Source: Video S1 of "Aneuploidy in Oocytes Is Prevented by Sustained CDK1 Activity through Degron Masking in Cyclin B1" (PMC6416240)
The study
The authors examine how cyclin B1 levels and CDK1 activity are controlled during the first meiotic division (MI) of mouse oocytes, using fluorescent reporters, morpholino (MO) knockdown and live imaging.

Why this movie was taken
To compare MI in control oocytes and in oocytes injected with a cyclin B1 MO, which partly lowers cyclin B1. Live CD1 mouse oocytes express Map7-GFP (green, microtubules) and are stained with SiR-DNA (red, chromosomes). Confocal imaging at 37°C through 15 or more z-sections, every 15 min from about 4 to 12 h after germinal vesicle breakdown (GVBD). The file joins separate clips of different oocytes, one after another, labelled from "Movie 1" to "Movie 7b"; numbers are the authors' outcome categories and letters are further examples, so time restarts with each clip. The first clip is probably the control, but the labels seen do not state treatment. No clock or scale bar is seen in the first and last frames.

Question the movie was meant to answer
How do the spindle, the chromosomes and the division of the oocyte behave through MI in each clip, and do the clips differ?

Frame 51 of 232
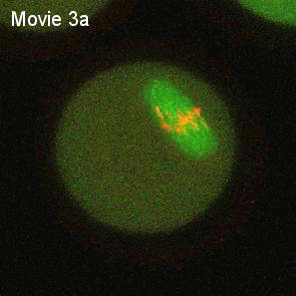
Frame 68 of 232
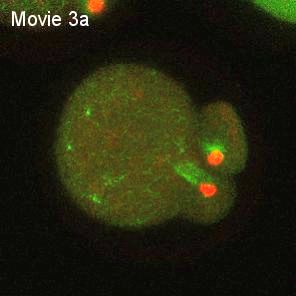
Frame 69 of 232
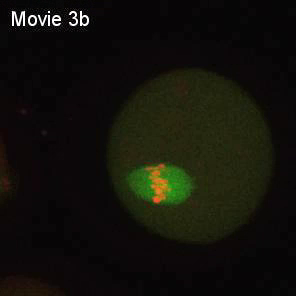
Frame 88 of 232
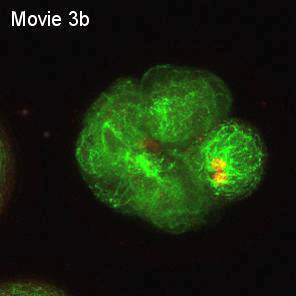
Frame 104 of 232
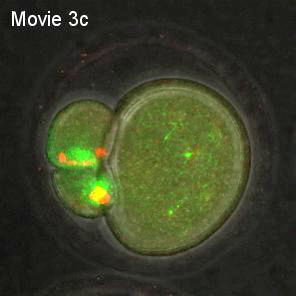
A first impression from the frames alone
Both anaphase sets leave the egg, each apparently inducing its own cortical bulge. Seen: in 3a a U-shaped midzone joins two neighbouring bulges, each holding one set (frame 60). In 3c a spindle flat against the cortex (100) gives two small lobes and an egg with no visible chromatin (104). In 3d a pole-first spindle turns oblique before both sets leave (126-134). Movie 5 starts the same way (179). Established: chromatin near the oocyte cortex can induce actin-rich outgrowth through Ran-GTP. Inference: the cell has no strong rule limiting it to one polar body, so the only safeguard may be keeping one set far from the cortex. Orientation at the moment of anaphase, not at clip start, would then decide whether the egg keeps a genome. Low CDK1 could weaken late spindle anchoring.

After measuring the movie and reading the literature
Side-on egg division can expel both chromosome sets
In three selected mouse egg clips from a cyclin B1-reduction experiment, both chromosome sets were pushed out into neighbouring small lobes and the egg kept no visible chromosomes; a fourth made the same two lobes but took both sets back.

An oocyte normally meets its first meiotic division with one spindle pole toward the cortex, so one chromosome set leaves in the polar body and one stays. First, what is missing: this file has no side-on control, no actin, Ran or myosin reporter and no z-depth, so cause and mechanism are untested.

What is seen is real. In 3 of 9 clips with a scoreable anaphase (3a, 3c, 3d) both sets end in lobes outside the egg. In 3a the two lobes rise together, joined by a U-shaped midzone; in 3c and 3d the second follows the first. A fourth, clip 5, makes two lobes and takes both sets back. A fifth, 3b, is side-on but blebs, and both sets end in one fragment. Four clips keep one set.

The spindle was 68-87 degrees from the radius before anaphase in 3a, 3b, 3c and 5, and 4-35 degrees in the four that kept a set; 3d measured 35, overlapping them. Tilt could hide a steeper angle. Depth separates better: the sets differ by at most 0.060 oocyte diameters in early anaphase in the five, and at least 0.204 in the four. But I chose the frames after seeing the clips, and clip 2 later has equal, deep sets and still keeps one.

Geometry is thus a likely contributor, not a proven cause. The claim that the egg has no rule limiting it to one polar body is not supported. In meiosis II the spindle starts parallel and makes two protrusions, yet rotation leaves one set inside. In meiosis I, untreated non-perpendicular spindles are described as cleaving near-symmetrically or giving one polar body, and chromosomes without a spindle sustained no protrusion in 16 of 16 and 21 of 21 oocytes. A changed cortex after cyclin B1 loss, where blebbing is reported, may be needed.

The source paper already names and plots the outcome (phenotypes 3 and 5) and prints clips 3a and 5 in Fig 6B; I found no angle and no mechanism. Fig 5 images, the S7 page and mmc3 were not viewed, as my calls ran out.

Nearest known is PMC8448345. What remains is narrow: in 3a and 5, two protrusions coexist unrotated for about an hour, a state its model calls unobservable in vivo. Against this, 3c and 3d did become asymmetric and still lost both sets. Controls with spindles turned side-on, imaged in 3D with actin and RhoA reporters, would decide.

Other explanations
1) Furrow mechanics (about 20% as main cause): the nearby midzone furrows one side and squeezes both ends outward. For: one-sided furrow between lobes in 3a and 5; distance-dependent furrowing (PMC3179692, PMC6168559). Against: lobes are small and sit over each set, unlike near-symmetric cleavage reported when no pole protrudes. No reporter here separates it from cortical induction.
2) General cortical instability after cyclin B1 MO (about 15% as main cause; likely contributor). For: heavy blebbing in 3b, extra blebs at 3c f102 and 3d f133, and blebbing reported in the paper. Against: 3a and 5 show no other blebs. Best fit for 3b.
3) Projection artefact (<5% for 3a and 3c, about 10% for 3d). Against: lobes visible in brightfield in 3c and 3d; both sets lie outside the body circle in at least one frame of each.
4) Low CDK1 weakens late anchoring: cannot tell. The paper's pre-anaphase spindle-cortex distance is more variable in MO oocytes (variance p = 0.004), but its mean does not differ (p = 0.309) and no angle is measured. 3a and 3c turned toward tangential and 3d turned obliquely before anaphase; clip 5 was side-on throughout; there is one control clip.

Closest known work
Nearest: PMC8448345 (passages read), MII mouse. Same: parallel spindle, one protrusion per set, inward midzone. Differs: MII; rotation leaves one set inside. Its model calls the symmetric no-rotation solution unstable and not observable in vivo.
PMC6168559 (passages read), MI mouse: angle and protrusion decide asymmetry; protrusion needs a spindle; untreated non-perpendicular spindles cleave near-symmetrically or make one polar body. Differs: no double expulsion in the passages read.
PMC3179692 (passages read): chromosome-induced caps and distance-limited furrowing in MII.
PMC2746308 (passages read): sperm chromatin with its own spindle gives a second, synchronous polar body. Differs: separate spindles.
PMC7162913 (passages read): low nocodazole in MII expels all chromosomes into one polar body. Differs: unsegregated, one lobe.
PMC7341875 and PMC12542822: keyword search only, nothing relevant.
Left as new: the association, in MI, of matched set depth and mostly tangential spindle with loss of both sets. The outcome itself is the source paper's phenotype 3.

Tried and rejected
Orientation alone as the rule: rejected, 3d (35 deg in projection) overlaps 2 and 7b (33-35). 'Each set induces its own bulge' as universal: rejected by 3b (both sets in one fragment); 3c and 3d were sequential. Equal depth as sufficient: rejected by clip 2 f36-42 (equal but deep, one set kept). Lobe-area measurement discarded (contaminated by a crescent). Two-set split discarded where sets fuse or specks enter (3b f86, 7a f213-216, 3d f136-137). My earlier '2.5 h without rotation' for 3a is narrowed to about 1 h, because after the midzone parts at about f63-64 the lobes may simply be closed.

